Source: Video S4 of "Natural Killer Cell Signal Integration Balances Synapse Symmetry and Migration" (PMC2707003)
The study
The authors place human NK cells on target cells or on glass coated with antibodies or ligands for chosen receptors, and examine how signals from the activating receptor NKG2D, the inhibitory receptor NKG2A and the integrin LFA-1 affect cell shape, actin and movement.

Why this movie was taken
It is one of a set comparing single and combined antibody coatings. A cell of the human NK line NKL, transfected with YFP-actin, is on a glass slide coated with an equal mixture of anti-NKG2D and anti-NKG2A antibodies, so both receptors can be engaged together. Single panel, greyscale: brightness reports YFP-actin. Imaging is by TIRF microscopy (100x objective), which lights only a thin layer next to the glass, so the view is of the cell's contact face. Scale bar 5 µm. Playback is stated as 15 times real speed; the frame interval and total duration are not given, and no clock is printed.

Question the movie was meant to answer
How is actin arranged at the contact with the glass, and how do it and the cell outline change over time, when both receptors are engaged together?

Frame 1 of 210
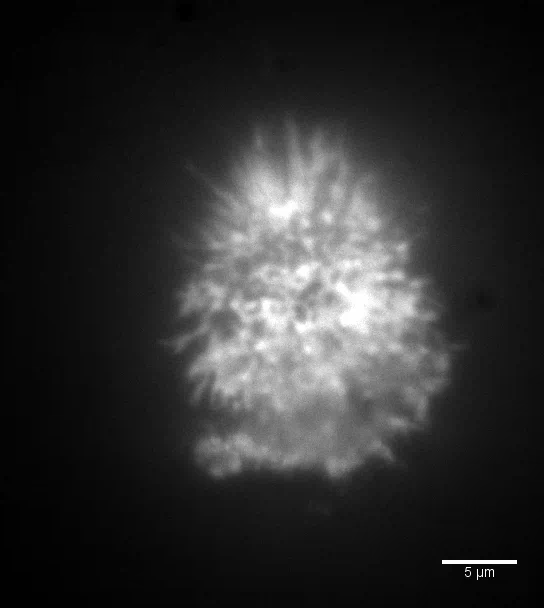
An NK cell decides whether to attack by weighing opposing receptors at its contact with another cell, and here antibody-coated glass stands in for the target. From other work, NKG2D signals through DAP10 to PI3K and Grb2-Vav1, which drives Rac and Arp2/3-dependent actin assembly, and NKL cells on anti-NKG2D alone often build a dense peripheral actin ring, which they do not on anti-NKG2A (PMC3172219). NKG2A, paired with CD94, recruits phosphatases such as SHP-1 through its ITIMs, and these can dephosphorylate Vav1 and stop that programme early (PMC2538587). The coating offers no LFA-1 ligand, so the test is which signal governs the actin when both receptors can be engaged at once.

The NKL cell has already spread, with a contact roughly 18 by 23 µm, so NKG2A engagement has not prevented adhesion or spreading here. YFP-actin fills the contact as a mesh around small actin-poor gaps, rather than gathering into a clean peripheral ring, and it is already densest in an off-centre patch about 2 µm across near one flank. Defocus blurs this frame, so the bright foci could be podosome-like structures or membrane folds pressed to the glass. Thin radial spikes, probably filopodia or retraction fibres, fringe much of the edge, while one end carries a smoother, dimmer sheet with a ragged actin-rich rim, perhaps a lamellipodium. A single frame cannot show whether any edge is advancing, retracting or stable.

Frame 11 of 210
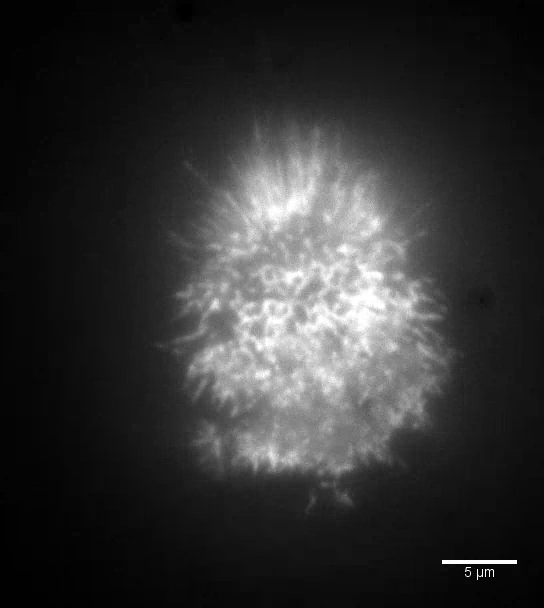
The NK cell keeps its spread contact while remodelling actin mainly at one end. Most of the outline and many radial spikes hold position, so there is neither general collapse nor sustained outward spreading so far. At the smooth sheet's rim, actin gathers into short-lived bright foci that then fade, while the lobe at one corner dims and breaks into fine projections. This suggests rapid local assembly and disassembly, probably Arp2/3-driven, though membrane lifting out of the TIRF layer would also dim the signal.

A small branched actin patch, barely detectable at first, brightens about 1–2 µm beyond this rim. It is probably a protrusion touching down ahead of the edge, linked to the cell by membrane above the illuminated layer.

Centrally, the foci now resolve into joined, winding ridges and loops around persistent gaps. Sharper focus explains much of this, and it weakens my suggestion of discrete podosome-like structures, favouring a connected cortical network or membrane folds. Active remodelling alone does not reveal which receptor dominates.

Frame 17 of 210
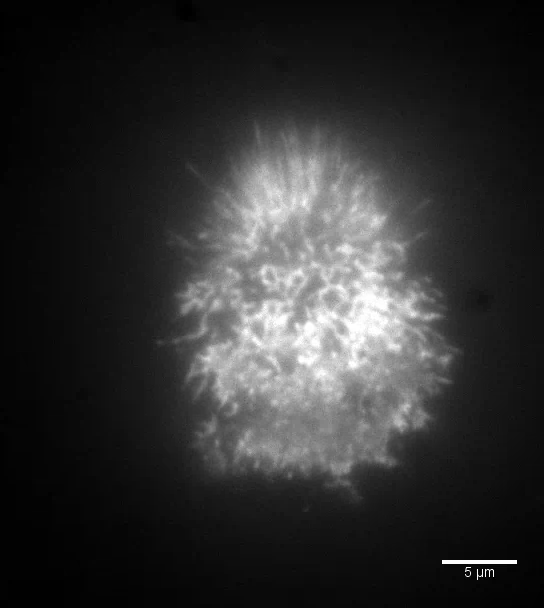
The NK cell holds its footprint while actin turns over inside it, so the contact is neither spreading nor retracting overall. The long spikes keep their tips in place, which suggests they are anchored to the antibody coating.

At the smooth sheet, the actin-rich foci along the rim fade and the front has so far gained only a hint of ground. The outlying branched patch does not become new contact of its own: one branch dwindles to a dot, and the rest thins to a short strand joined to the rim. My touchdown idea still fits, but the protrusion was brief, either being drawn back, losing its actin or lifting off.

The sheet and the central network behave differently. Foci within the sheet creep inward, away from the rim, by about 0.03 µm per frame, as in the retrograde flow that rim assembly and myosin pulling produce in other spreading cells. The network behind shows no such flow: its main loops and gaps keep their places while individual ridges brighten, join or fade. So co-engaging NKG2A has not frozen actin; assembly at the front is probably balanced largely by this rearward movement.

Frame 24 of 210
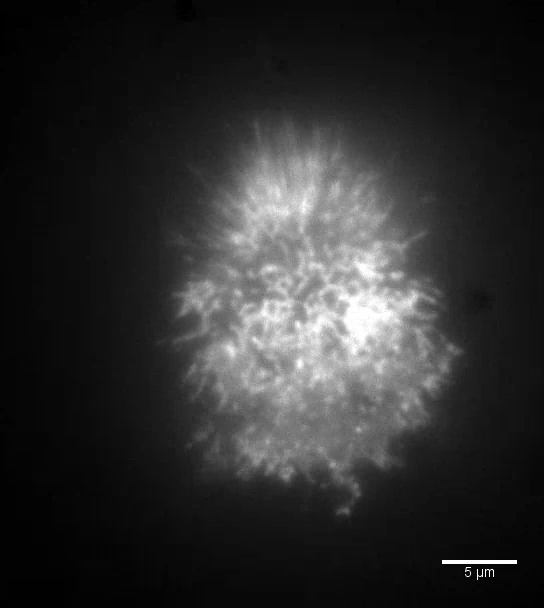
The NK cell is intensifying the off-centre actin patch that has been there since the start, while most of its footprint holds. Ridges around it merge over the interval, so the dense region widens to about 3 µm across, with a smaller one strengthening beside it, as the central ridges on the sheet side dim. Local Arp2/3-driven assembly or myosin-driven gathering could do this. So could membrane pressing closer to the glass, since both raise the TIRF signal, and I see no clear stream of foci moving into the patch.

At the smooth sheet, the rim's actin clumps toward one corner thin out, and small puncta appear within the sheet. Meanwhile a kinked, actin-rich strand grows outward from the rim to about 2–3 µm beyond it. It arises where the earlier branched patch faded, so I was too quick to call that protrusion a failure: this site has been renewed. Still, one narrow strand is not a broad advancing front. Some side spikes fade, perhaps lifting or losing actin, so their anchorage may be temporary.

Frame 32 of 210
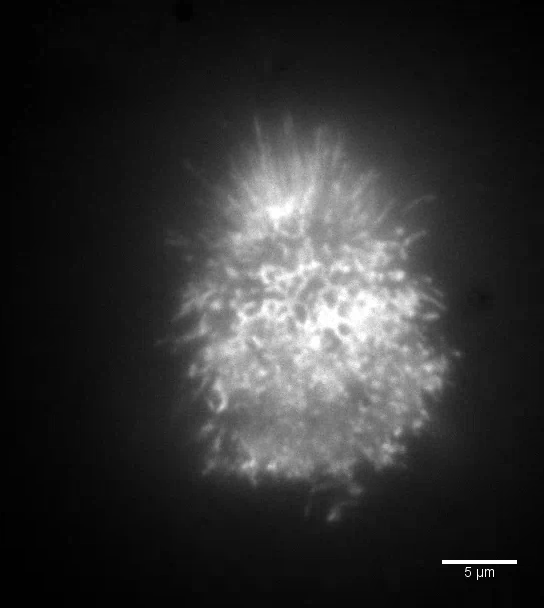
The NK cell is loosening the dense actin patch without losing it. Its outer side dims, and a second bright spot strengthens about 2 µm nearer the cell centre, so the dense actin stretches inward and wraps around several rounded, actin-poor gaps roughly 1 µm wide. Myosin pulling on a cross-linked network, or local disassembly beside new assembly, could produce this; slightly sharper focus late in the interval exaggerates the gaps. In other NK studies, NKG2D activation opens holes in the actin mesh where lytic granules dock, about 0.45 µm wide (PMC3172219). The gaps here are larger and could equally be membrane lifted off the glass, and no granules are labelled.

At one flank, a short actin streak appears and curls into an open loop, perhaps a small ruffle or fold. Actin also builds at the base of the radial spikes. The strand beyond the smooth sheet thins and fragments without becoming contact, while the rim behind it only creeps outward. Overall, the contact stays spread while its actin keeps reorganising.

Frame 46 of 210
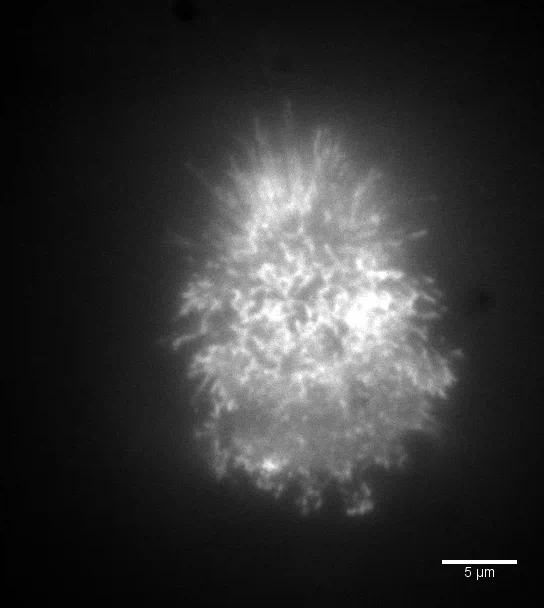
The NK cell is advancing the front of its smooth sheet locally and pushing small actin-rich lobes beyond it. Past the rim, the thin fragments give way to two compact actin clusters. These thicken while the rim turns ragged and reaches towards them by up to about 1 µm, and a bright focus builds just behind late in the interval. Branched, Arp2/3-type assembly is the likely driver. Averaged along the front the rim has crept out by about 0.3 µm, so this is slow local extension rather than general spreading; one adjoining corner loses its foci and dims.

The dense actin patch tightens again, its bulk shifting about 1 µm back towards the flank, so it fluctuates around one site. The rounded gaps beside it change outline and partly merge into irregular spaces between winding ridges, yet the main openings remain where they were. That suggests long-lived actin-poor sites with mobile borders; membrane held off the glass remains possible. The flank's loop also breaks into short streaks, fitting a transient ruffle, while the overall footprint persists.

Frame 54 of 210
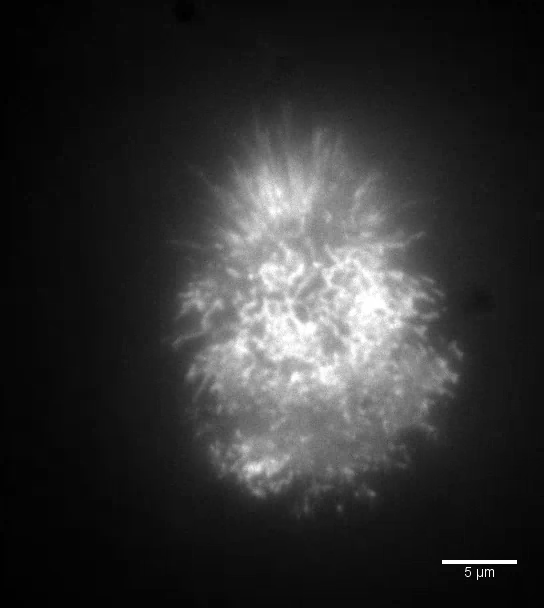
The NK cell is shifting its protrusive activity along the front of the smooth sheet, while keeping a modest gain in ground there. The bright focus behind the rim expands into a dense band about 2–3 µm long, then loosens into a mesh about 5 µm wide that fills the adjoining corner, which had recently lost its foci. A burst of branched assembly followed by dispersal or disassembly would explain this, though a ruffle settling onto the glass could look similar.

Meanwhile, the two clusters beyond the rim open into loops, fragment and dwindle to scattered puncta, with the usual ambiguity between actin loss and lifting. These outlying clusters were therefore short-lived, but the rim behind them has not fallen back: averaged along the front it now lies about 0.8 µm further out than at frame 11.

Centrally, the dense flank patch shrinks as ridges thicken and join nearer the cell centre and at the network's border with the sheet. Several gaps persist but change shape. The radial spikes largely hold, so dual coating still permits vigorous local remodelling and a slow creep of one edge, without collapse.

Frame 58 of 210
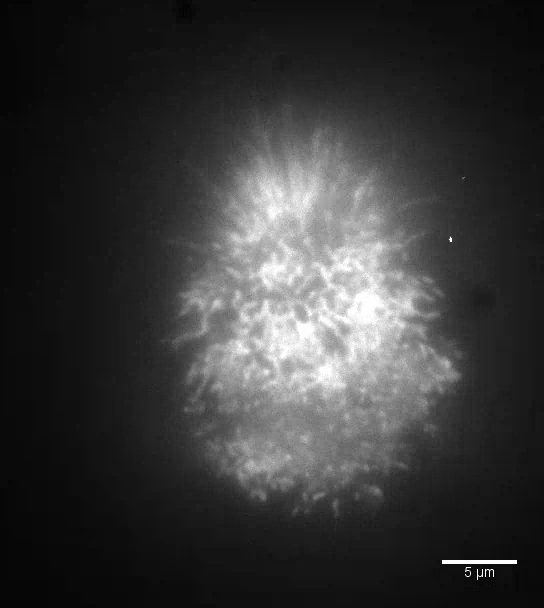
The NK cell is dismantling the actin burst at the corner of its smooth sheet while renewing small protrusions just beyond the rim. The corner mesh dims steadily to scattered dots, yet the outline there barely moves, so the ground gained earlier is kept although the burst adds nothing clear to it. Filament disassembly or dispersal probably explains this better than edge retraction, although membrane lifting could contribute. Beyond the neighbouring rim, the puncta thicken into short rods and a rounded lobe about 1.5 µm wide, again at a site that had faded. Repeated local Arp2/3-type assembly would fit this.

In the central network, actin becomes more compact at a node beside a persistent oval gap and at the border with the sheet. Slight defocus at the end blurs the ridges, so I would not read their softening as network loss. The flank patch remains dense, so the shrinkage I noted has not continued. One thin side spike also reaches further outward, while the overall footprint holds.

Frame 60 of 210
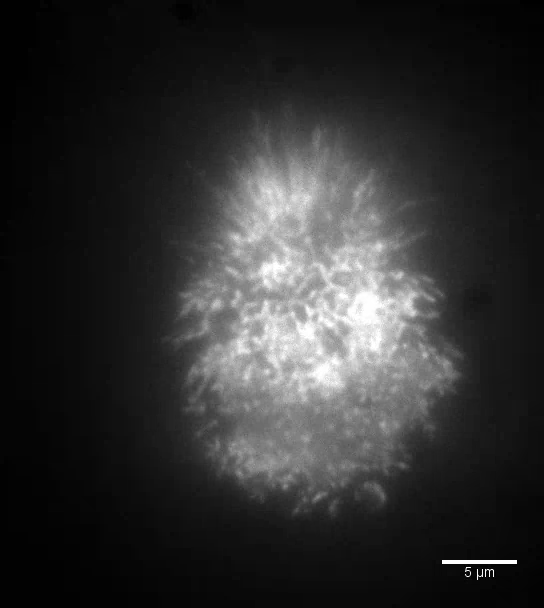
The NK cell is reshaping its newest protrusion beyond the sheet's rim rather than enlarging the contact. The rounded lobe there opens into a hook about 1.5 µm across, with actin kept along its outer curve and lost from its middle. Assembly confined to the membrane edge, with disassembly behind it, would produce this in a tiny ruffle, though the middle could instead be lifting off the glass. The neighbouring rods persist but change shape, and foci dim along the adjoining rim and at the cell's side corner, so actin still turns over quickly at these margins.

The inner network changes much less over the same interval: the flank patch, the node and its oval gap all stay in place. Its ridges sharpen again, supporting defocus as the cause of their earlier softening. The thin side spike I described as reaching outward is already faint, so that extension was brief or only briefly within the TIRF layer. The overall footprint holds.

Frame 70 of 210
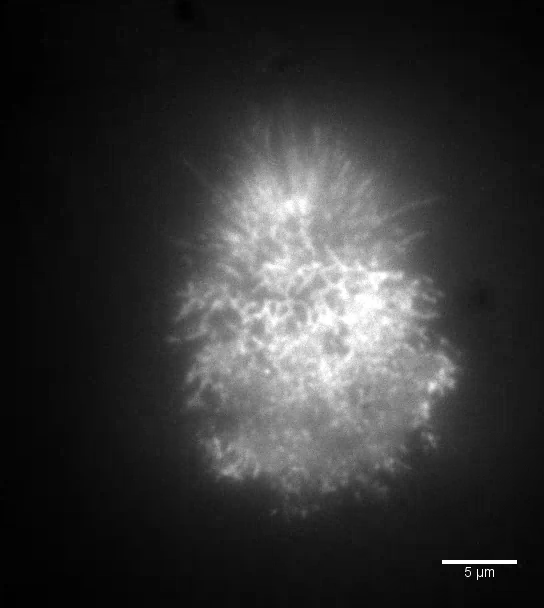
The NK cell is moving its peripheral actin assembly to new sites, now favouring the side margin of the smooth sheet. The hook beyond the front fades and is gone by late in the interval, and the neighbouring rods shrink to scattered puncta, so this protrusion again gains no lasting contact. Meanwhile, bright foci appear and strengthen along the side corner, where foci had been dimming, and the opposite front corner regains actin too. Local bursts of Arp2/3-type assembly, each soon ended by disassembly or lifting, would fit this pattern. The rim itself keeps its earlier gain, lying about 0.9 µm further out than at frame 11, while foci behind it continue to drift inward through the sheet.

The inner network changes at its bright parts more than at its openings. The node at the sheet's border disperses, and the compact flank patch spreads into a broader mesh bordered by a sharp ridge, while smaller patches open into loops. The gap beside the former node persists but becomes rounder and more irregular. Thin side spikes become visible again, so co-engagement continues to allow remodelling and slight extension at the sheet, without collapse.

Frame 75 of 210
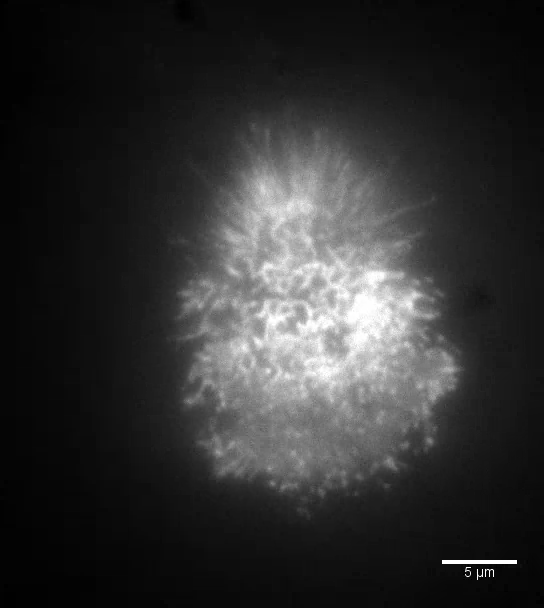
The NK cell is compacting its flank patch slightly again, so the spreading into a broader mesh that I described last time was temporary. The patch becomes a tighter mass roughly 2–3 µm across. It has occupied this region since the first frame, loosening and tightening but never vanishing. A site maintained like this suggests sustained assembly or repeated myosin-driven contraction, though closer apposition to the glass would also raise the TIRF signal.

Nearby in the central network, ridges rearrange around small neighbouring gaps, leaving a wider irregular opening bounded by actin, while the gap beside the former node persists. At the flank edge, short projections define a clearer open loop.

The burst along the sheet's side margin is already subsiding: its bright foci soften into a diffuse, rounded lobe with little outward gain. Foci at the opposite front corner also dim, while a few strengthen along the front rim. The footprint and radial spikes otherwise hold.

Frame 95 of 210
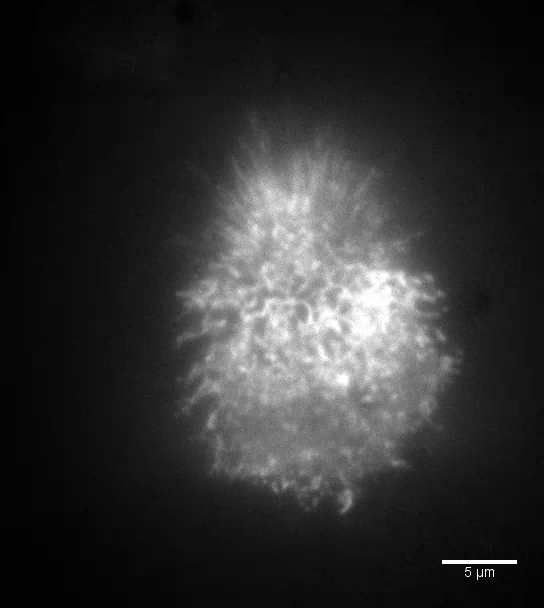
The NK cell keeps actin gathered at its flank patch throughout this interval, the patch broadening somewhat, while protrusion at the sheet's front stays brief. Sustained local assembly, contraction or close apposition to the glass could all maintain the patch. The sheet's front rim first builds a short bright band, which soon disperses. Later a new projection appears beyond another part of the rim, at the familiar outlying zone, and thickens into a hook about 1.5–2 µm long. Such renewal fits repeated Arp2/3-type bursts in a small ruffle.

Along the margin opposite the flank patch, open loops straighten into slanted, actin-rich spikes that reach outward by about half a micrometre, so this edge is extending thin protrusions rather than withdrawing. The side lobe flattens and loses foci.

The gap beside the former node is crossed late by curved actin ridges, so its borders are mobile even though the surrounding area stays actin-poor. A compact focus appears late at the network–sheet border. At the spike end, actin signal is now lower relative to the network than at the start, through actin loss or membrane lifting, although the spike tips keep their places. The rest of the footprint holds.

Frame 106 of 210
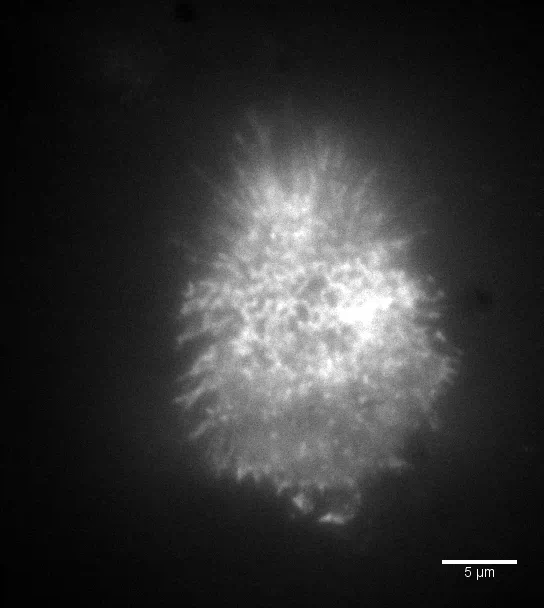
The NK cell is enlarging its newest protrusion beyond the sheet's front, the broadest outlying structure at this site so far. The hook first curls into a small loop, which then widens to an arc about 4 µm across by joining or nearing a neighbouring cluster, with actin along its outer edge and little in its middle. Edge-confined Arp2/3-type assembly in a ruffle, with disassembly or lifting behind it, would explain this, as in the smaller hook earlier. The outer edge gains under 1 µm. On the flank-patch side of the front, a short actin-rich spur also brightens and then dims.

At the flank patch, the outer part opens into mesh while actin condenses into a tighter mass nearer the centre, fitting contraction or relocated assembly. Rounded gaps about 1 µm wide become clearer beside it, at sites that were already actin-poor. The compact focus at the network–sheet border broadens and disperses.

Slanted spikes become more prominent along the margin opposite the patch, which now reaches its furthest outward position, up to 1 µm beyond where it lay around frame 60. So the cell extends that margin modestly while the spike end dims.

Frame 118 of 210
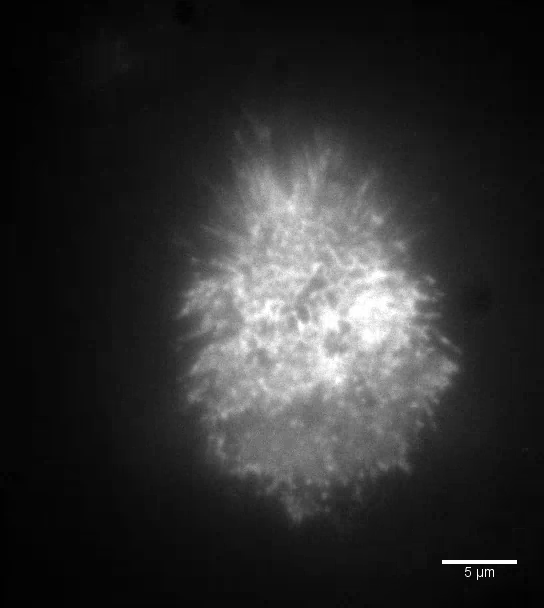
The NK cell is dismantling the broad arc beyond the sheet's front, so this largest outlying protrusion also brings no lasting spread. Its far side breaks into puncta while the nearer cluster rounds into a small ring, then collapses into a wedge that meets the ragged rim and dims. The wedge begins to move inward late on, as actin in a ruffle being drawn back would, though lifting could also dim it.

In the central network, the focus at the sheet border re-forms and strengthens, then loosens into ridges as the gap between it and the flank patch clears again to about 1.5 µm wide. The patch itself first loosens, then regathers nearer the flank as a rounder mass about 3 µm across, so its inward condensation was temporary. Two neighbouring gaps merge into an oblique slit. Both this slit and the cleared gap occupy sites that were actin-poor at the start, so the openings are long-lived while the ridges between them shift.

Along the margin opposite the flank patch, the slanted spikes shorten or fade and the edge moves up to 1 µm inward locally. This mostly returns the ground that margin had just gained. The spike end continues to lose signal, although its tips stay in place.

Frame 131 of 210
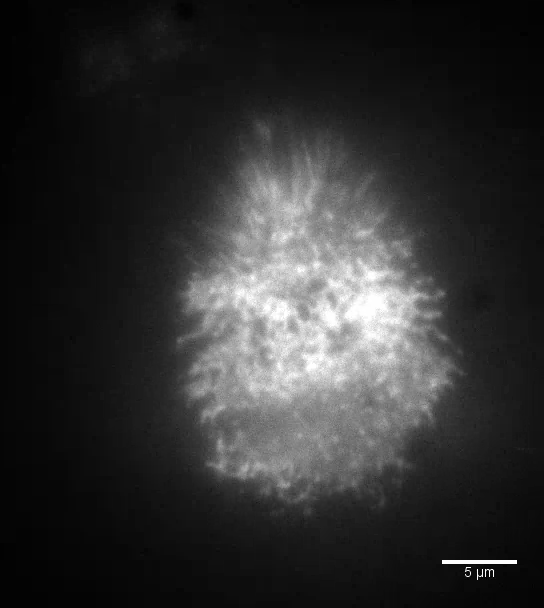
The NK cell is again moving protrusive actin along the sheet's front, dismantling the wedge while building a new cluster at the front corner on the side away from the flank patch. The wedge breaks into small loops and puncta that travel inward at about 0.06 µm per frame, so retrograde flow, rather than fading alone, draws this protrusion back by roughly 1 µm. The corner's foci strengthen from about mid-interval into a ragged band some 2–3 µm long without a clear outward gain, and they too slide inward, as expected when assembly at the edge is matched by rearward flow. A faint hook also appears beyond the far part of the rim late on.

In the central network, the focus at the sheet border disperses into mesh and ridges crowd into the neighbouring gap. The oblique slit separates again into its two long-standing gaps. The flank patch loses its sheet-side portion and narrows into an elongated mass, yet remains dense.

Slanted spikes are distinct again along the margin opposite this patch, with no further inward movement there. At the spike end the bright margin recedes by a few tenths of a micrometre. A few micrometres beyond that end, a separate faint patch has enlarged, probably another cell settling on the coating.

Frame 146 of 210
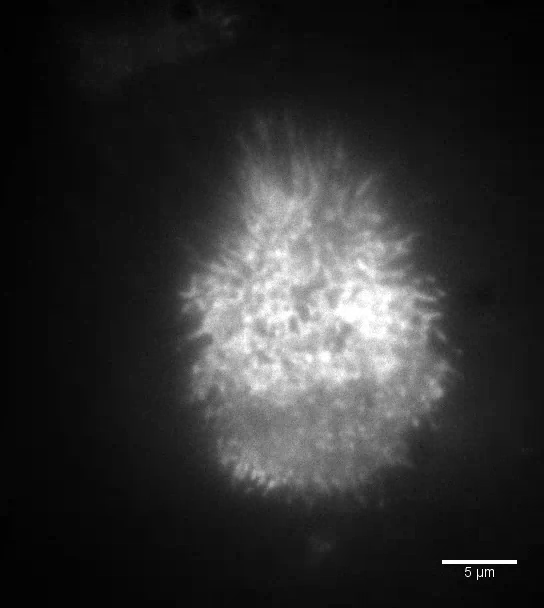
The NK cell is carrying actin rearward from the front corner of its sheet faster than anywhere else I have followed. The ragged band there, which I read as another protrusive burst, slides inward at about 0.07 µm per frame and ends as a row of short, parallel oblique bars set about 1 µm further in. The corner's outer limit hardly moves meanwhile, so retrograde flow of newly assembled actin fits better than withdrawal of the edge. The hooks beyond the rim disappear, and the side corner draws in by about 0.7 µm, though lifting could contribute. A faint patch then appears about 3–4 µm beyond the front, perhaps a protrusion touching down again.

In the network, actin at the sheet border strengthens, then resolves into a row of discrete foci; mid-interval defocus exaggerates its earlier solidity. The flank patch changes shape but shifts by under 1 µm. Several central gaps keep their places, as they have since the start.

Elsewhere the contact contracts slightly. The margin opposite the flank patch moves in by about 0.5 µm, and the spike end's bright margin recedes further, now about 2 µm from its early position, while that end dims relative to the network. Its spike tips remain as fine extensions, like retraction fibres, although loss of actin or lifting of membrane would look the same.

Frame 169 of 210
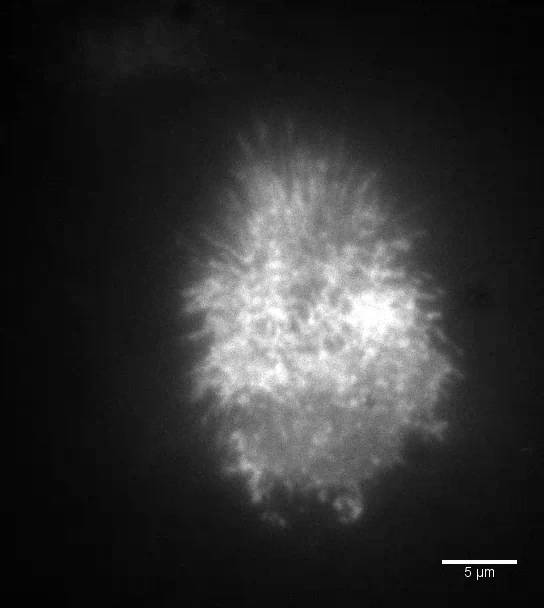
The NK cell reaches its smallest contact early in this interval and then begins to recover, restarting protrusion at the sheet's front. Around frame 157 the footprint is about a tenth smaller than in the first third of the movie, mainly because the spike end has dimmed and drawn in. That end then brightens slightly and its margin edges back outward.

At the front, the faint distant patch fades early without becoming contact. A small focus then appears nearer the rim, thickens and opens into a ring about 2 µm across, its actin concentrated around the outside. Another edge-confined Arp2/3-type burst in a small ruffle would fit this. Meanwhile the bars at the front corner merge into a ragged strand reaching outward, with a small cluster beyond it, and a forked projection forms at the side corner. The rim between these structures stays notched, so the front is not advancing as a whole.

In the network, foci at the sheet border strengthen, briefly leave a short bar, then disperse. The flank patch becomes more compact and shifts about 0.5 µm nearer the flank. Its persistence suggests a favoured site of assembly or contraction, though closer apposition remains possible. Slanted spikes sharpen along the opposite shoulder.

